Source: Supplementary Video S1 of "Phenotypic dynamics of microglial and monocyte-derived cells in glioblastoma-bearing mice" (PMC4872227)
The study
The authors graft a spheroid of GL261 mouse glioma cells expressing DsRed into the cortex of immunocompetent LysM-EGFP//CD11c-EYFP reporter mice, and follow immune cells in the living brain through a cranial window, alongside flow cytometry and immunostaining.

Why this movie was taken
It is a fast time-lapse from the set that examines how the two labelled cell populations behave, here at day 21 after grafting in an anaesthetised mouse. Intravital two-photon imaging; one frame every 10 s for about 10 min (printed clock 00:00 to 09:50, min:s). Green: LysM-EGFP cells (reporter for peripheral myeloid cells). Yellow: CD11c-EYFP cells (reporter for microglia and dendritic cells). Red: DsRed tumour cells. Three panels of the same field, judging by the colours: green at left, yellow in the middle, all colours merged at right. Scale bar 20 µm.

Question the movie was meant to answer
Over ten minutes, what do the green and yellow cells do in shape and position, relative to the tumour cells and to each other?

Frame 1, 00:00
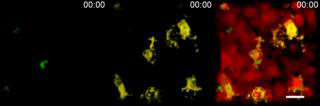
By day 21 the GL261 glioma has replaced this patch of cortex: DsRed tumour cells are packed through most of the field, and the immune cells sit among them. Two myeloid populations are labelled. LysM-EGFP marks cells recruited from blood, mainly neutrophils, monocytes and their progeny. CD11c-EYFP marks dendritic cells and microglia that have switched on CD11c, which under a tenth of microglia do in healthy adult brain (PMC11102220). In other work, resting microglia hold their bodies still while their processes survey the tissue, whereas recruited myeloid cells crawl by amoeboid movement. Ten-second sampling can separate these behaviours.

At the start, CD11c-EYFP cells dominate, as expected in this model, where microglial CD11c-EYFP cells lead early tumour invasion and LysM-EGFP cells arrive in mass later (PMC6816183). About half a dozen have bodies roughly 15 µm across, ragged outlines and short, thick or fragmented-looking processes, so activated microglia are likely and dendritic cells possible. Only three small LysM-EGFP cells are evident. The brightest, about 10 µm and bent into a crescent, lies against the lower edge of a central CD11c-EYFP cell, and another lies beside the elongated cell at the lower left, so the two populations are already close neighbours. Three CD11c-EYFP cells overlap DsRed material: the central cell's rounded lower body, the lower central cell, and one over an intense DsRed spot about 10 µm wide, the size of a whole cell. They may be wrapping or have engulfed tumour cells, but overlap in depth could look the same. Motility cannot yet be judged.

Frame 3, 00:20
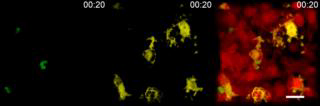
Over twenty seconds the CD11c-EYFP cells hold their bodies in place and rework only their edges. The cell over the intense DsRed spot loses signal from one side arm while the opposite arm stays, perhaps slightly longer. Actin-driven extension and withdrawal of processes would suit activated microglia or dendritic cells probing their surroundings. The scattered spots beside the largest cell also shift, but thin processes slipping through the focal plane could do the same. The DsRed spot keeps its place and size, so engulfment remains unproven.

The LysM-EGFP cells show the first hints of amoeboid behaviour. The crescent-shaped cell stays against its CD11c-EYFP neighbour and curls slightly. The isolated cell becomes more compact and its centre shifts about 2 µm, while the one beside the elongated CD11c-EYFP cell brightens and edges toward it. Stationary neighbours argue against tissue drift, but shape change or movement in depth could explain such small shifts, so migration is not established.

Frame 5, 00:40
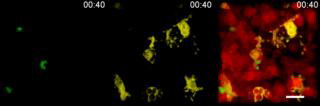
The CD11c-EYFP cells continue to survey from fixed positions, now with a clear example of directed remodelling. The scattered spots above the largest cell give way to a thin, continuous process reaching about 10 µm from its upper edge, while a stub on its opposite side withdraws. That sequence suits actin-driven extension and retraction within one cell better than the whole cell leaving focus. The cell over the DsRed spot becomes spikier. The lower central cell rearranges its rim around two rounded hollows that contain DsRed signal; these could be membrane folds or phagocytic cups around tumour material, but a single plane cannot show uptake.

The isolated LysM-EGFP cell rounds up with its centre about 2 µm further on, but its signal doubles over the same 20 s, so it may be rising into the focal plane as much as crawling across it. The lower-left cell edges about 1 µm closer to its elongated neighbour. The crescent stays in contact with its CD11c-EYFP partner, so not all LysM-EGFP cells are travelling.

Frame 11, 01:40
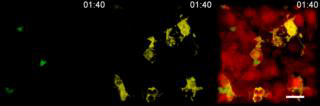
The crescent-shaped LysM-EGFP cell now changes most. It holds its curve until about 01:10, then draws in its lower lobe and is compact against its CD11c-EYFP partner by 01:40, its centre about 2 µm closer. Rear contraction while the front stays attached would explain this, although a lobe leaving focus could look similar, since its signal falls by about a quarter. The lower-left cell dims and spreads at 01:30, and the isolated cell shifts only about 0.5 µm in the minute.

The partner changes too. Its rounded lower body, solid at first, dims by about a third while the rest of the CD11c-EYFP population keeps its signal, and the DsRed beneath shows through more. Cytoplasm may be thinning over a tumour cell, or the body may be tilting out of the plane.

The CD11c-EYFP bodies stay put while their processes turn over. The largest cell loses its upper process after about a minute, while a thin arm linking it to the spots on its flank becomes clearer, skirting a weakly DsRed-positive round area. The cell over the intense DsRed spot withdraws its upper spikes and lengthens a side arm. The DsRed spot and the lower central cell's hollows persist, without visible engulfment.

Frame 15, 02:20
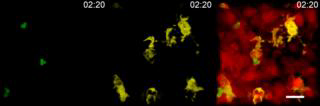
The isolated LysM-EGFP cell now crawls. It moves forward at each step, stretching along its path at 02:00 and then rounding up, and covers about 6 µm in 40 s (8–9 µm/min). This cycle fits amoeboid migration by front protrusion and rear contraction. Having barely moved in the previous minute, it seems to pause and go.

The lower-left LysM-EGFP cell withdraws the arm that overlapped its elongated CD11c-EYFP neighbour, is compact by 02:00, then lengthens along that cell's flank, its centre about 3 µm farther away. Its approach was therefore transient. The crescent-derived cell stays with its partner, perhaps held by adhesion.

CD11c-EYFP bodies remain anchored. The crescent cell's partner progressively extends a hooked process, about 8 µm long by 02:20, from its far end, while the cell over the DsRed spot shortens some arms. The largest cell and its neighbour are joined by a faint beaded strand for a single frame at 01:50, a first possible touch between them. The lower central cell's lower hollow opens, weakening the case for a closed phagocytic cup there, though focus could matter.

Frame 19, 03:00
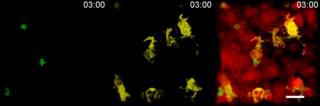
Two neighbouring CD11c-EYFP cells remodel fastest now and apparently touch for a moment. The cell beside the largest one sends a wedge-shaped process toward it at 02:40. By 02:50 a continuous bridge of about 10 µm joins them, and by 03:00 its middle has thinned. Actin-driven protrusion and retraction would act this quickly, though processes crossing at different depths could mimic contact. The same cell also curves a process around a weakly DsRed-positive round area, forming a loop about 8 µm wide by 02:50. This resembles a phagocytic cup, but the loop becomes less distinct by 03:00 and no uptake is visible.

The largest cell withdraws its lower stub within about 30 s while growing short side branches, so it redirects its probing without moving its body. The lower central cell draws in its lower extensions and spreads sideways over DsRed-positive tissue.

The isolated LysM-EGFP cell nearly halts, shifting under 2 µm and flattening, which supports pause-and-go crawling. The crescent-derived cell remains beside its partner.

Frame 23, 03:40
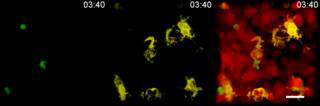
The two neighbouring CD11c-EYFP cells reach for each other again but do not clearly hold contact. A strand almost spans the gap at 03:20, fades by 03:30 and is broken by 03:40, although the largest cell then sends a second arm toward its neighbour. Together they nearly encircle a DsRed-poor space. Repeated actin-driven probing probably explains this, though overlap in depth remains possible. The largest cell also builds a thick protrusion on its opposite flank at 03:30, which spreads into a ragged edge by 03:40, while the tip of its long thin arm turns outward. The neighbour's loop, clearest at 03:10, breaks up without visible uptake, so it was more likely a probing process than a completed phagocytic cup.

The crescent-derived LysM-EGFP cell slides about 3 µm outward from its partner's body, becoming lobed while its near end still appears to touch. Its adhesion may be loosening. The partner keeps its long hook, and its lower body begins to look patchy, darker over one side of the DsRed it covers. The isolated LysM-EGFP cell rounds up and stays nearly still, extending its pause.

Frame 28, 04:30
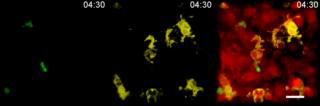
The central CD11c-EYFP cell now looks like a shell around a tumour cell. Its lower body resolves from about 03:50 into a rim with a darker centre, surrounding a rounded DsRed-positive object some 10–12 µm wide, with one thick, bright patch on the inner side. Membrane wrapping a tumour cell would give this picture, as would cytoplasm spread over it; an optical section cannot tell whether the wrap is complete.

The LysM-EGFP cell at its edge straightens into a rod about 12 µm long, its centre about 3 µm farther out while its near end still touches. It is probably pulling away from a remaining adhesion, but full detachment is not seen. The isolated LysM-EGFP cell ends its pause and crawls again: round until 03:50, it stretches along its path at 04:00 and by 04:30 has gathered most of its body at the leading end, about 7 µm further on. Front protrusion followed by rear contraction would explain this, and it strengthens the pause-and-go pattern.

The CD11c-EYFP bodies stay anchored. The largest cell replaces ragged edges with short, blunt protrusions, and its newer arm toward its neighbour becomes a thick stub, so that contact is not consolidated. The lower central cell narrows and extends two downward legs, while the cell over the DsRed spot builds a bulbous arm tip. The DsRed spot persists, without visible uptake.

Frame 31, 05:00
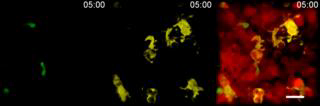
The LysM-EGFP cell beside the central CD11c-EYFP cell lengthens from about 12 to 16 µm. Its near end stays put while its far end creeps outward and the bright far lobe thins into an even strand. This suits a crawling cell stretched between a protruding front and a rear still held by adhesion, close against the CD11c-EYFP outline. Its partner meanwhile starts a new process from the waist between its hook and its rounded shell, on the side facing a DsRed-poor space. The isolated LysM-EGFP cell holds until 04:40, stretches by 04:50, then shifts its body about 3 µm forward by 05:00, another short crawling step. The lower-left cell stays in place.

The largest CD11c-EYFP cell draws out a tapered arm from its upper corner that appears to meet its neighbour. That neighbour again curls a process over the same weakly DsRed-positive round area, so it repeatedly probes one target, still without visible uptake. The cell over the DsRed spot thins its bulbous tip into a slender arm and strengthens its lower leg, which is longest and brightest at 04:50–05:00, while the lower central cell loses its side extensions. Their bodies remain anchored.

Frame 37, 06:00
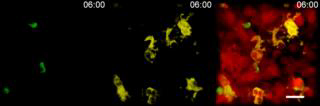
The largest CD11c-EYFP cell shifts its probing from its neighbour to the adjacent tumour tissue. Its arm toward its neighbour thins within about 20 s, breaking that contact again, and its bright-tipped lower stub shrinks away by 05:40. Meanwhile two processes extend from its opposite end, one along the edge of a DsRed-positive cell. A thin arc links its body to the flank spots around 05:40, then fragments, so some of those spots probably belong to its own process. Its neighbour keeps its process arched over the same weakly DsRed-positive area, a longer hold than before but still without visible uptake. The cell over the DsRed spot retracts its slender arm and keeps its lower leg throughout, thinning it only toward 06:00.

The central CD11c-EYFP cell's shell becomes clearer, its DsRed-positive centre now nearly free of EYFP signal, and its new side process extends further. The LysM-EGFP cell beside it shortens from about 16 to 12 µm by drawing in its far end while its near end stays put, so this stretch was followed by recoil. The isolated LysM-EGFP cell advances about 2 µm and rounds up with a short trailing tail, consistent with rear contraction. The lower-left cell stays put.

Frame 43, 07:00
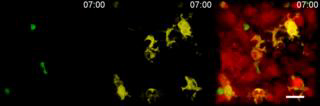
The CD11c-EYFP cell at the intense DsRed spot now wraps more of it. Its body opens around a hollow from about 06:20, and by 07:00 its processes border the spot along one side and below, with a tip at the opposite upper edge. This is a sign of close membrane engagement, perhaps an early phagocytic cup, but the spot keeps its size and place, so uptake is still not shown. The central CD11c-EYFP cell keeps the shell around its DsRed-positive object and grows its side process into a strong arm, while a bump on its upper part points the same way; the two now flank a DsRed-poor space. The lower central cell's lower hollow opens by 06:20, leaving an arch with spreading legs. The largest cell replaces its longer processes with short spikes, while its neighbour reaches toward it again and keeps its arch over the weakly DsRed-positive area.

The central LysM-EGFP cell stretches again to about 14 µm, thinning between two brighter ends while its near end holds. This reversal fits repeated probing from an anchored rear. The isolated LysM-EGFP cell draws in its tail by 06:50 and rounds up, shifting only about 2 µm: another pause.

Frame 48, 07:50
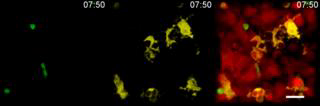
The central LysM-EGFP cell now parts visibly from its CD11c-EYFP neighbour. It evens into a rod about 16 µm long as its far end creeps outward, and by 07:30 a gap of about 4 µm separates its near end from the CD11c-EYFP outline. The near end itself has moved only about 1 µm; the CD11c-EYFP cell's lower tip has also withdrawn or left focus, so both sides probably contribute. The other two LysM-EGFP cells stay put, the isolated one still paused.

The CD11c-EYFP cell at the intense DsRed spot loosens its wrap. It withdraws the tip at the spot's upper edge by 07:20, keeps a thin rim along one side, and briefly swells an arm end beside the spot's base around 07:40. The spot keeps its size and place, so this looks more like reversible probing than the early phagocytic cup I suggested. The central cell's two arms reach further round the DsRed-poor space without meeting. The lower central cell draws its spread legs back into a rounded rim around its lower hollow by 07:50.

The largest cell briefly links to its flank spots by a thin strand at 07:10, then builds a blunt protrusion at that corner. Its neighbour's upper arm apparently touches it from 07:10 and stays joined, their longest contact so far, while still arching over the weakly DsRed-positive area without visible uptake.

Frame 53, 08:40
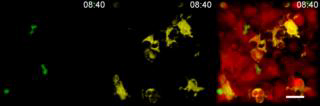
The central CD11c-EYFP cell completes a ring. The two arms that have been growing round the DsRed-poor space curve toward each other at 08:00–08:20 and by 08:40 are joined, enclosing a gap about 5 µm across. Two protrusions of one cell meeting around an unlabelled cell or process would explain this; they could also merely cross in depth. Below it, the shell around the DsRed-positive object persists.

The isolated LysM-EGFP cell ends its long pause and changes direction. It stays round through 08:00, pushes out a short extension by 08:10, then branches, and by 08:40 is about 11 µm long, with its centre about 2 µm further on and its new protrusion roughly at right angles to its earlier path. Competing actin-driven protrusions, one of which may become the new front, would explain this. The central LysM-EGFP cell shortens from about 16 to 13 µm and thickens, remaining several micrometres beyond its former partner. The lower-left cell stays put, round and brightest around 08:10.

The cell at the intense DsRed spot wraps it again: its body opens into a thin curved rim by 08:30 while an arm lengthens along the spot's base. The spot keeps its size and place, so this repeats reversible engagement. The elongated cell opens a rounded hollow at its upper end. The largest cell and its neighbour remain apparently joined, and the neighbour still arches over its weakly DsRed-positive target. All bodies remain anchored.

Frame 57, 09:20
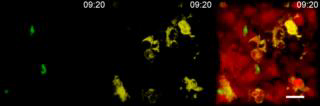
The isolated LysM-EGFP cell resolves its competing protrusions: it stays branched at 08:50, draws into one short rod by 09:00 and becomes a tapered spindle by 09:20. Its centre shifts only 1–2 µm, along its new direction, which brings its edge to within roughly 8 µm of the central CD11c-EYFP cell's hook, without contact. The central LysM-EGFP cell bends its rod back into a crescent, still a few micrometres from the CD11c-EYFP outline. The lower-left cell stays small and round and fades to about a quarter of its brightness by 09:20, which suits movement out of the focal plane better than spreading.

The central CD11c-EYFP cell keeps its ring closed around the DsRed-poor space for the whole interval, so this is not a passing flicker. The cell at the intense DsRed spot sprouts a thin process away from the spot at 08:50, thickens it by 09:00 and partly withdraws it by 09:20. Its thin rim bordering the spot persists, so it can extend elsewhere while holding that engagement; uptake is still not seen. The largest cell's neighbour holds its arch over the weakly DsRed-positive area unchanged, and its apparent link to the largest cell weakens toward 09:20. The lower central cell's rim becomes fainter and more broken, possibly through focus.

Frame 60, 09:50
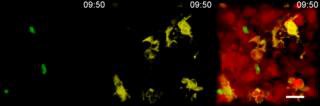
The CD11c-EYFP cell at the intense DsRed spot redirects its probing once more: by 09:30 its upper arm swells into a rounded, hollow-looking end beside the spot, which flattens somewhat by 09:50. This could be a ruffle or a small cup, but the spot keeps its size and place, so uptake remains unproven. The central cell keeps both its shell around a DsRed-positive object and its closed ring, and the largest cell's neighbour keeps its arch over the weakly DsRed-positive area, so these embraces outlast the quicker probing. The largest cell joins an isolated fragment at its upper edge into a continuous process by 09:50. The elongated cell fills its upper hollow and tapers.

The isolated LysM-EGFP cell draws in its spindle by 09:40 and then tilts obliquely, barely advancing, perhaps repolarising. The central one straightens from crescent to rod in place. The lower-left cell stays compact and doubles its dim signal, so it had not left.

Over ten minutes, CD11c-EYFP cells remodel around fixed bodies, whereas LysM-EGFP cells vary: one crawls intermittently, one lets go of its CD11c-EYFP partner and shifts a few micrometres, and one mainly changes shape locally.

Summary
This grafted glioma houses two kinds of myeloid cell that change shape differently, probably through actin. CD11c-EYFP cells kept their bodies anchored and continually extended, retracted and hooked processes, often within 10–30 s. At this stage of this model they are likely to be mostly activated microglia (PMC6816183), though dendritic cells are not excluded. Some embraces lasted longer. The central cell's solid lower body thinned after 01:00 and by 04:00 was a shell around a DsRed-positive object 10–12 µm wide; it then grew two arms that closed a ring round a DsRed-poor space by 08:40. The cell at the intense DsRed spot wrapped it (07:00, 08:30) and loosened (07:20). The largest cell and its neighbour apparently touched briefly (01:50, 02:50, 05:00), then for about two minutes from 07:10.

LysM-EGFP cells, recruited from blood, were more varied. The isolated one crawled in bursts (01:40–02:20, 04:00–05:40) between pauses, turned at 08:10, and ended about 17 µm from its start. The central one compacted against its CD11c-EYFP partner, slid outward from 03:10, stretched and recoiled, and was visibly apart by 07:30. The lower-left one mostly stayed put. DsRed tumour tissue kept its layout, so these movements are not tissue drift. Uptake of tumour material was never demonstrated.

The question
The movie answers most of it for shape and position. Comparing 00:00, 02:20, 04:30, 07:50 and 09:50, CD11c-EYFP bodies keep their positions while their outlines change, whereas the isolated LysM-EGFP cell travels among stationary tumour cells. Relative to each other, the clearest event is a transient contact: the central LysM-EGFP cell overlaps its partner's edge until 04:30, lies within about 1 µm until 07:00, and is several micrometres away afterwards, a net shift of about 5 µm. The isolated cell's path brings it from about 27 to 8 µm from that same CD11c-EYFP cell, without contact. Relative to tumour cells, several CD11c-EYFP cells form rims over DsRed-positive objects, but a single plane cannot separate wrapping, engulfment and overlap, and three LysM-EGFP cells cannot represent a population.

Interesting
First, CD11c-EYFP cells embrace DsRed-positive objects on two time scales. The central shell lasts at least six minutes; the wrap at the intense spot comes and goes. They could be testing live cells, nibbling them, or already holding them in a phagosome. The shell's appearance is fairly certain, its meaning is not. Fast z-stacks with lysosomal or pH-sensitive labels would distinguish these.

Second, the LysM-EGFP cell in contact with a CD11c-EYFP cell travelled little, whereas the free one crawled. In stroke, neutrophils touching microglia are likewise almost immotile while free ones migrate (PMC5854356), and LysM-EGFP and CD11c-EYFP cells often touch in this tumour model (PMC6816183). Contact might arrest the cell, or cell type or simple chance might explain three cells. I am confident of the contrast, not its cause. Ly6G and CCR2 labelling, longer tracking and integrin blockade would test it.

Third, two CD11c-EYFP cells repeatedly bridge and withdraw before a longer link. They might exchange signals, space themselves by contact repulsion, or probe the same tissue by chance. Apparent contact is moderately certain. Volumetric imaging, calcium reporters, ablation of one cell and comparison with randomised process paths could separate these possibilities.

